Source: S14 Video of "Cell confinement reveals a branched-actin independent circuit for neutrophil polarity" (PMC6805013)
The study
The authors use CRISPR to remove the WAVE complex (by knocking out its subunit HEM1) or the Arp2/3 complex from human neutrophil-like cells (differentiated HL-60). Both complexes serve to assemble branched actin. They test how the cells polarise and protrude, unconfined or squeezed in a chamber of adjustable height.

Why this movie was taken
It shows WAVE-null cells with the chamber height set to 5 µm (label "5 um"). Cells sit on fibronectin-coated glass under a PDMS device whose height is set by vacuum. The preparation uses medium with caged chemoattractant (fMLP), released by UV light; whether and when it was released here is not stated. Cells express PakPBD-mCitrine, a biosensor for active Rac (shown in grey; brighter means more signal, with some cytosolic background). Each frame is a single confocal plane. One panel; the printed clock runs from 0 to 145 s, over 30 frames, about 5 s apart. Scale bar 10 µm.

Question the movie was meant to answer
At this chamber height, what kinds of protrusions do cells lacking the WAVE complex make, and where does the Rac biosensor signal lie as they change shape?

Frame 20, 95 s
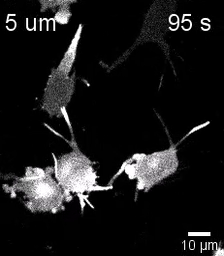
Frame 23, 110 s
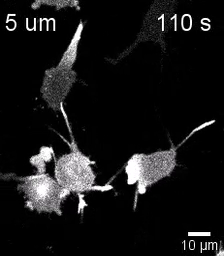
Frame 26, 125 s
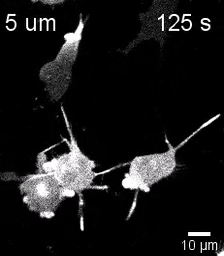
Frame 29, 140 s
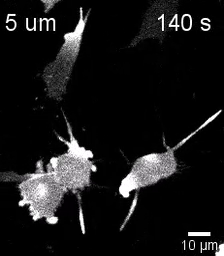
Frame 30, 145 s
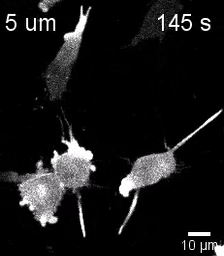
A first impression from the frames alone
The Rac patch may circulate around the cell margin instead of jumping between sites. Seen: the bright patch lies on the lower-right side at 95-105 s. By 120 s brightness and knobs lie along the lower-left side, by 125-130 s in a large knob on the left flank, and by 135-145 s in a cap at the top. The order fits one direction of travel over much of the perimeter in about 45 s, although at 115 s some signal remains on the right edge. Known: Rac and actin regulators form travelling waves in neutrophils. Inference: a lateral excitable wave may persist without WAVE and recruit knobs as it passes. The notes call this re-aiming and do not test for rotation.

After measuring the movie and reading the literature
Rac patch more likely changes sites than circles
In one gently squeezed white-blood-cell-like cell, a bright patch of Rac signal fades and new bright blebs appear at several places on the rim; the outermost blebs come up in clockwise order, but the patch itself is not seen to travel.

The tests that would decide this cannot be run on this movie: 1 s imaging, a membrane or volume marker, and a cell free of neighbours. What follows is one sequence in one WAVE-null cell in a 5 um chamber.

The first reader's places are real. The lower-right side is bright to about 105 s, a knob stands on the left flank at 120-135 s, and a knobbly cap fills the top from 135 s.

Some measurements favour travel. In the outermost ring, profiles 10 s apart fit a clockwise turn in 9 of 9 pairs, by 80-100 degrees in four of them; the rim ring also steps clockwise at 110-130 s, and at 120 s lower-left and left may be joined. These fits are modest, and the sequence includes a lower-left knob that may belong to the neighbour.

More favours replacement. The patch had stood still since about 75 s. At 110 s it is gone: the rim is nearly even and saturation in the body falls from 13% to 1%. Signal next rises at the right edge. The lower-left knob was bright at 100 s, before the patch had faded, near blebs on the neighbour's rim, though no clear dip separates it later. At 135 s left and top are both bright with a dim sector between, and an upper-right bleb preceded the cap. Inner-ring shifts have no consistent sign. The first reader's own refutation, the old patch vanishing before a new one appears, is met at 5 s resolution.

The best reading is that one Rac zone fades and several blebs form at overlapping times, the top becoming largest. Competition among sites and the cause of fading are untested. A travelling bleb over a long arc remains possible; short lateral spreading, as in the widening cap, is likely. Thickness and focus are uncontrolled for the early patch.

The paper describes the nearest real thing. In strongly confined WAVE-null cells, bleb extensions travel along the periphery, reverse, and are compared with circus movements; Fig 6 and S5 Fig B plot them against Rac, and my S10 kymograph shows the zigzags. S1 Text says of this movie only that cells at 5 um alternate protrusion types. At 6 um in S7, bright sites hop in 2 of 2 cells; none of five movies opened showed a circling patch, though only some were measured.

A Rac wave persisting without WAVE is not supported.

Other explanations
1. A lateral excitable Rac wave persisting without WAVE and recruiting knobs (about 5%). For: outer-ring order and clockwise 10 s shifts. Against: the patch stood still for about 25 s, was gone at 110 s, and signal next rose on the opposite side. Order alone is weak: with four sites and a fixed start, 2 of 6 random orders run one way.
2. A mechanical circus-type bleb peeling round a long arc, Rac following (about 15%). For: the same clockwise outer shifts, the possible bridge from lower-left to left at 120 s, and the paper's travelling bleb extensions. Against: the dim gap at 135 s and the earlier upper-right bleb. Short arcs are likely: the cap widens into the upper-right (outer ring at 45 deg 11, 97, 170, 185 at 130-145 s), though this may be a merger.
3. Neighbour's blebs counted as this cell's (a contributor; about 55% for the lower-left knob). For: knobs on the neighbour's rim from about 80 s, dip at 100 s. Against: no clear dip at 115-125 s.
4. Thickness or focus rather than Rac (about 25% as a contributor to the broad early patch). One plane and no reference marker, so untested. Late thin blebs brighter than the thick body argue against it for those.

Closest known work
Nearest opened: PMC6805013 (source). Same: WAVE-null cells, same probe, bleb extensions running along the periphery with Rac at the front. Differs: strong confinement, 1 s imaging, frequent reversals, fairly stable Rac zone. Left as new: only that in one cell at 5 um the patch faded and blebs then came up at several sites, partly in clockwise order.
PMC10553818 (opened, passages): in HL-60 cells local Rac inhibition destabilises fronts and promotes exploration, a possible reason for fading; optogenetic, not bleb-based.
PMC4552846 (opened, keyword search only): blebbing in Dictyostelium and leukocyte fragments; no match for circus, rotating or travelling blebs.
PMC5762918 (not opened): travelling cortical protein waves in immune cells.
PMC9337749 (not opened): review of blebs.
The circus-movement papers (source refs 58-59) were not read.

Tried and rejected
An automatic disc fit misplaced the centre and was replaced by hand-fitted centres. The frame-to-frame measure on other cells is dominated by fixed fingers (83-93% zero shifts) and is weak evidence; its S6 track failed and is not used. S10 was a positive control for seeing slanted bands at 1 s, but not for 5 s sampling. No repeated frames were found in S14. Searches for rotating or circus blebs gave no closer paper.

